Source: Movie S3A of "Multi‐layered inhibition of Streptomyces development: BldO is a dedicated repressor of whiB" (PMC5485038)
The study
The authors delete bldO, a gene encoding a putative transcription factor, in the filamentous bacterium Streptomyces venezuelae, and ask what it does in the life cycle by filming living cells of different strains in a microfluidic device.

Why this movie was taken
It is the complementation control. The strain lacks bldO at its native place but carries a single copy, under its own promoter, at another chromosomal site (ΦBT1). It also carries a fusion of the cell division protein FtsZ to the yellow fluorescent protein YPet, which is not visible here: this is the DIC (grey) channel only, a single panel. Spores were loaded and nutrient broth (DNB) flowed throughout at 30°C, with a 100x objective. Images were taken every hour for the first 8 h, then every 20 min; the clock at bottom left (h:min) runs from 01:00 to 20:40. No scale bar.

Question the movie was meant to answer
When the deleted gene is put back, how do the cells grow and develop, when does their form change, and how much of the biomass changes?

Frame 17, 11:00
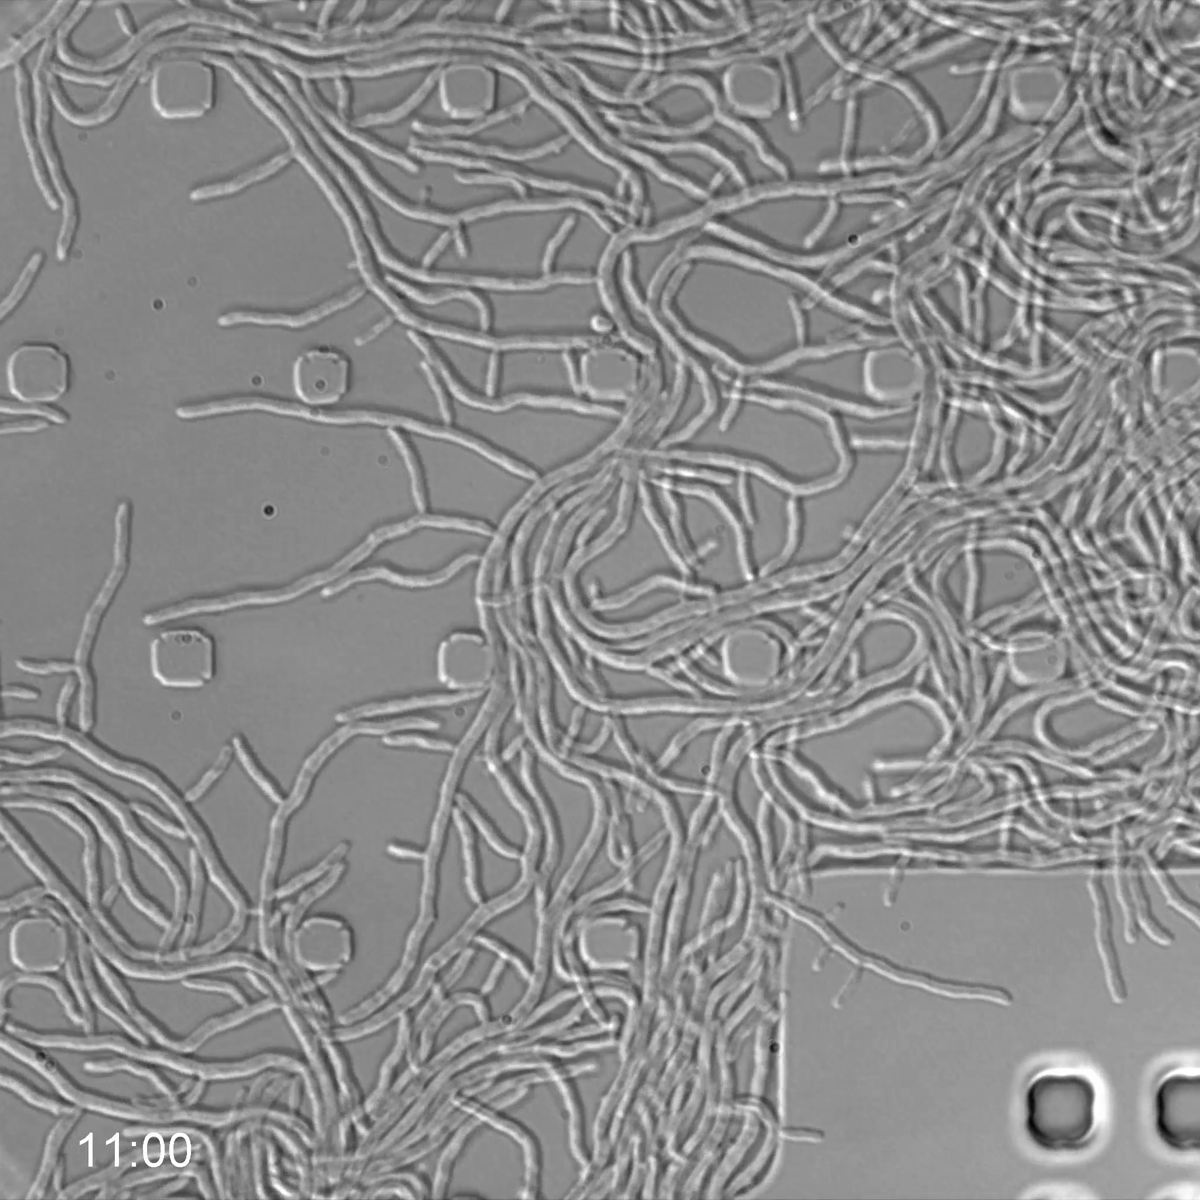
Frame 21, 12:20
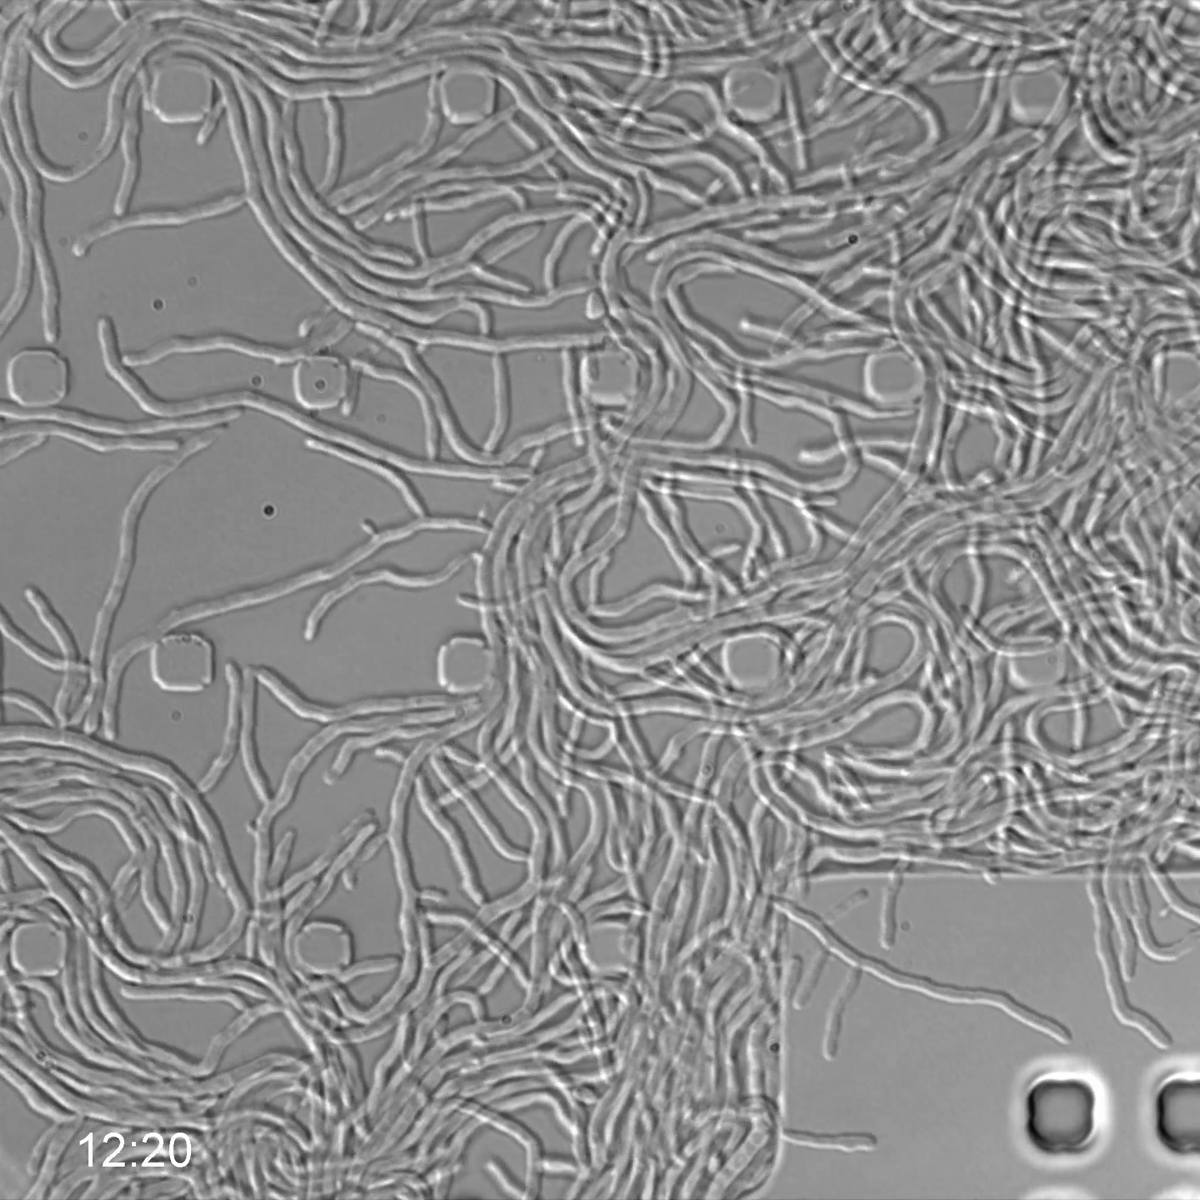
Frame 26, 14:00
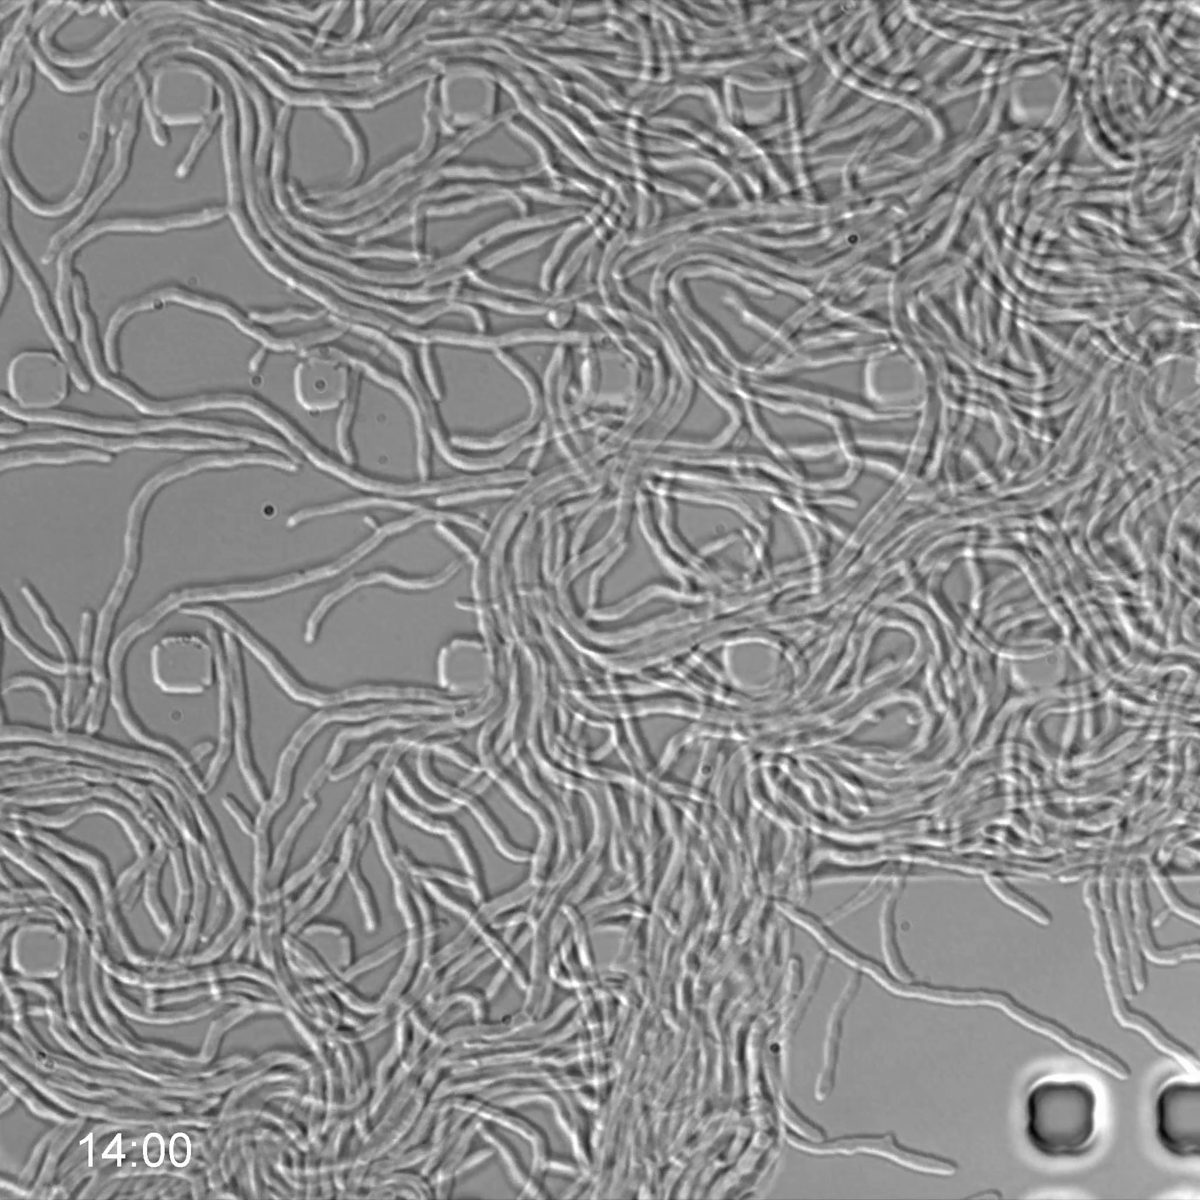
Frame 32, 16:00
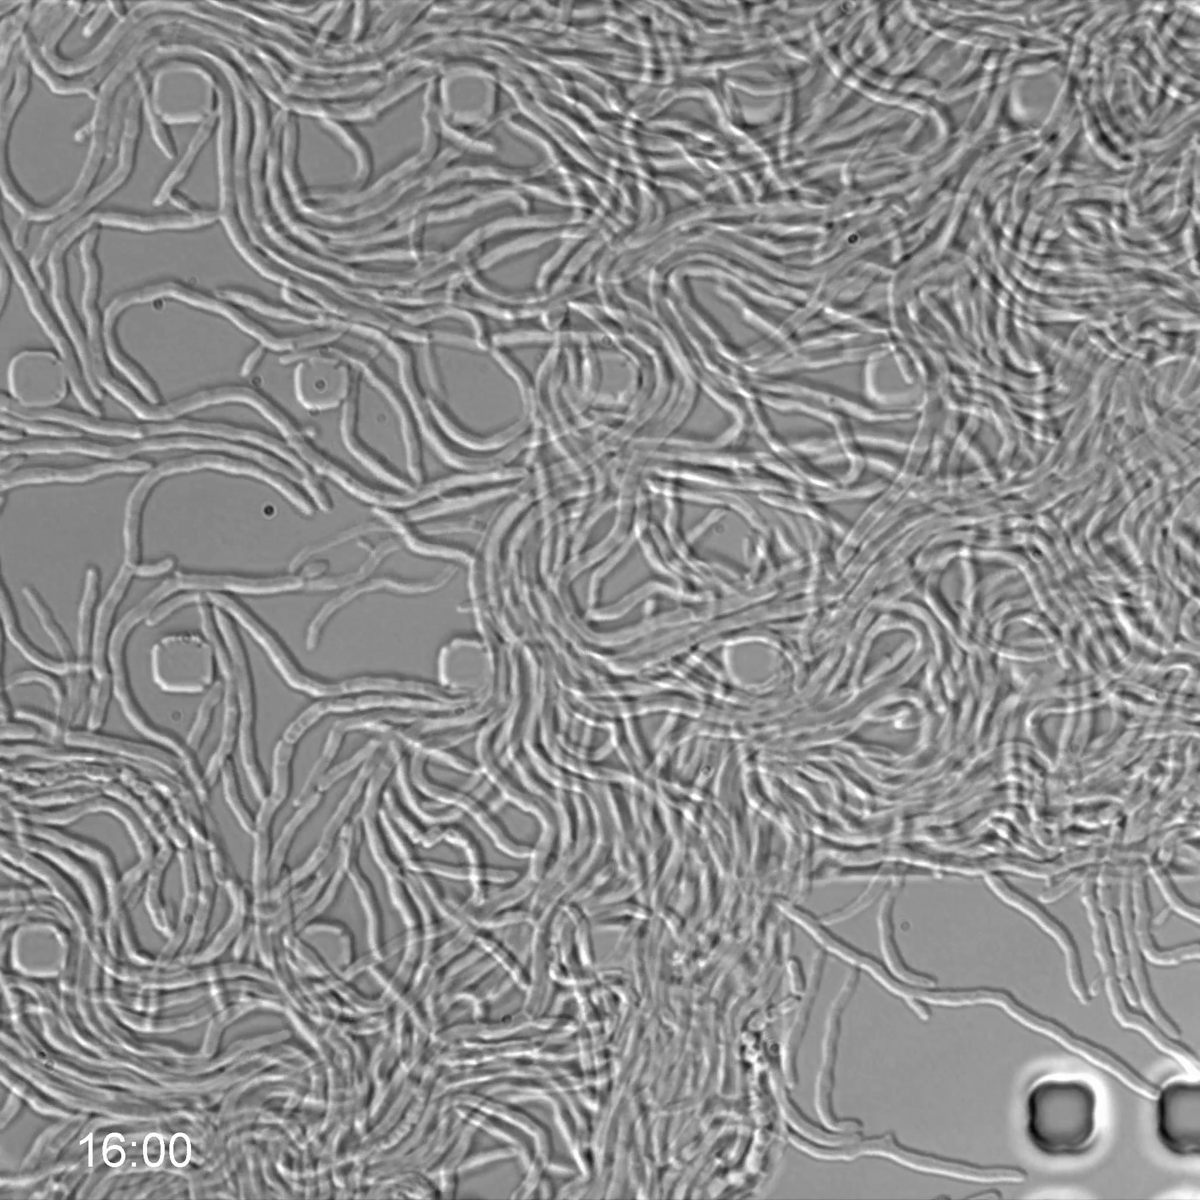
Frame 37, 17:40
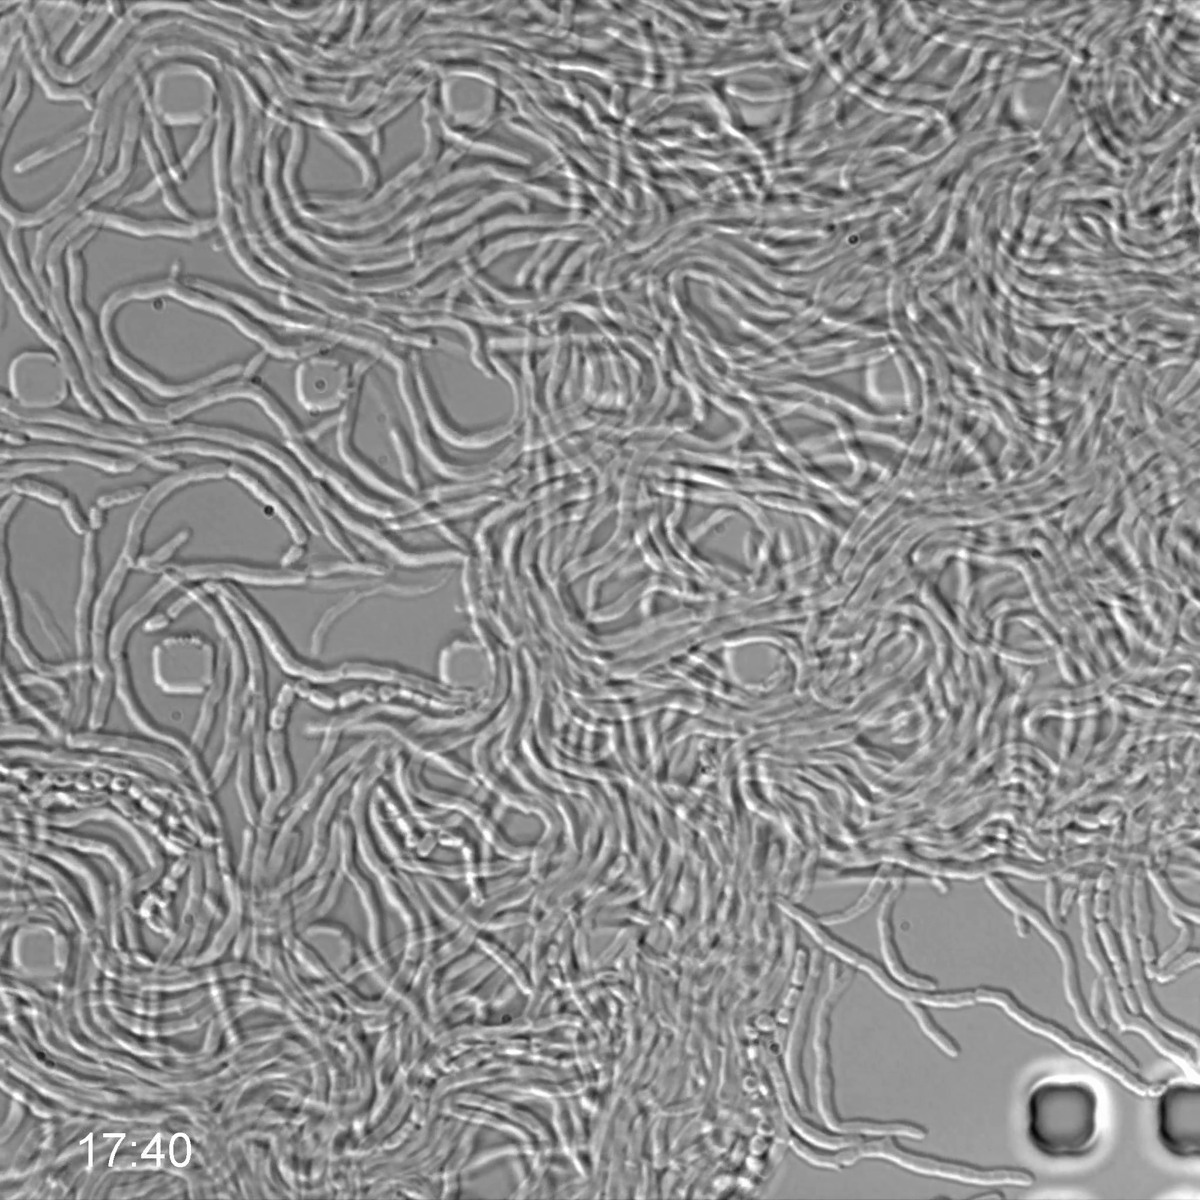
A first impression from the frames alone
Compartment death stops at one cross-wall in a fed, growing mycelium. Seen: two branches stop elongating by about 12:00, one with free space ahead. They fade to pale outlines between 15:00 and 16:00, and the parent hypha stays fully contrasted beyond one sharp boundary. Per the notes, the matched FtsZ-YPet channel shows rings fading without a ladder, diffuse signal lost by about 13:40, and a single earlier ring at the boundary. Inference: growth arrest, then protein loss, then lysis, contained by a vegetative cross-wall. Compartmentalised death of early mycelium is described for Streptomyces, but here arrest precedes optical fading by about three hours in an uncrowded spot. Phage, membrane failure, programmed death or phototoxicity could each be the cause.

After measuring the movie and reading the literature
Bacterial filament dies in stages, neighbour survives
In one case in one movie, a stretch of a branching soil bacterium with two side branches stopped growing, lost its fluorescent protein about one to two hours later and faded to an empty-looking outline hours after that, while the stretch beyond a single division ring kept its normal appearance and a new tip grew out at the boundary.

A Streptomyces colony is a network of long tubes divided by occasional cross-walls. In this complementation control, one branched stretch (n = 1, one movie) appears to die while its neighbour lives. No viability, potential or membrane dye was used, so death and its cause are inferred.

Both side branches were elongating and stopped in the same 20 minutes, 11:40 to 12:00. The upper one later swings, which mimics growth, but does not lengthen. In the YPet channel, a young ring at the parent's base fell from 81 to 7 units in that interval and a weaker one from 34 to 12; 4% of 115 bright peaks elsewhere were lost. This does not prove energy failure: rings also disassemble normally, and the boundary and arm rings roughly halved too. Diffuse signal in the lower branch first rose (7.8 to 13.4), then fell to 3.2 by 13:40 and 2.0 by 14:20, while the living side held 11-15 through 14:20. Later living-side values may include a neighbour, and near the boundary it dims.

Optical fading came last in mid-branch, 81 at 15:20, 64 at 15:40, 50 at 16:20, with neighbouring contrast unchanged. It was not one step: the lower branch's base paled by 12:20, contrast nearer the base declined gradually, and the upper branch was pale by about 15:00.

The boundary coincides with a ring that appeared at 11:20; that it built a complete wall is inference. The first reader missed the aftermath: one tip appears at the arm at 12:20, another buds at the distal boundary by 15:00 and extends from 14 to 92 px by 18:20. The second showed no clear YPet at first, so its origin in the living side rests on position.

The trigger is open. Early paling at the base beside a moving bundle suggests a local lesion, but protein did not leak at once. Whether the segment was one compartment is unproven.

The ordered sequence was seen in none of three other DIC movies. Wild type has pale, sharply bounded stretches by eye only; the mutant's pale segments were not confirmed in fluorescence.

The source passages, Figure 3 and supplement text do not report it. The main idea is published: Santos-Beneit and colleagues found in this species that wild-type lysis stops at cross-walls, neighbours keep growing and survivors regrow. What is left is the timing, in one untreated case: worth a dye experiment, not a new phenomenon.

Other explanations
1. Focus or optical artefact. Against: neighbouring DIC contrast unchanged at frames 30-31, YPet lost 2 h earlier with flat local background (17.2). 0.02.
2. Bleaching or lowered FtsZ level in a living vegetative hypha. For: the living side near the boundary also dims from frame 28. Against: living side 11-15 through frame 27 under the same exposures while the segment falls to 2; optical fade follows. 0.05.
3. Living but emptied, dormant or slowly degrading hypha. Against: no recovery to frame 46. No viability dye, so not excluded. 0.05.
Triggers, if it is death: 
4. Mechanical or local lesion at the branch base by the moving bundle. For: base pales first and fading nears the tip last; a new tip arises there at 12:20. Against: the upper branch stops just as early, and YPet rises until 12:40 instead of leaking at once. 0.35.
5. Spontaneous membrane/wall failure or programmed death. For: slow, staged. Against: no marker, no spatial pattern. 0.3.
6. Phage or prophage. Against: no abrupt burst; neighbours touching the ghost survive. 0.08.
7. Phototoxicity. Against: same dose over the field; no unexposed control, so untested. 0.1.
Remainder unassigned.

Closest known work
Nearest, opened: PMC5680176, Santos-Beneit et al. 2017, S. venezuelae in ONIX and home-made microfluidic devices. Wild-type lytic events were always limited to small compartments; an arrow marks a cross-wall apparently stopping lysis, and the neighbour stays viable and grows (Fig 2a-c, Movie 8). Under lysozyme, lysis of a branched segment is limited by presumptive cross-walls on either side (Fig 3b), and Fig 3 marks regrowth sites; fragments regrow from poles or new branches. I read its text, not its images or movies. Same: species, containment by a cross-wall, branched segment, surviving neighbour, regrowth. Left as new: in 1 untreated case, the order arrest, YPet loss, fade, with FtsZ-YPet marking the boundary site beforehand.
PMC8748795 (opened by passages): without cross-walls (sepX mutant) lysis is frequent; supports the protective role.
PMC10117723 (opened by passages): phage containment and regrowth at plaque scale.
Not opened, abstracts in search lists only: PMC1249576 and PMC3610822 (death and compartmentalised early mycelium on solid medium); PMC7193368 (blue/violet but largely not green (YFP) excitation halts B. subtilis growth).

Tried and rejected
Focus/drift: rejected. Field-wide ring loss between frames 19 and 20: rejected (4% of 115), but ordinary ring disassembly of a single ring is not. Growth of the upper branch at frames 24-28: it only swings, 130-142 px. Mutant pale segments as repeats: not supported by S2B. Living-side YPet after frame 27 as proof of survival: withdrawn, box may include a neighbour. A single synchronous optical step: withdrawn, base and upper branch pale earlier. Searches for an earlier report of ring loss before death gave nothing relevant, weak evidence of absence.

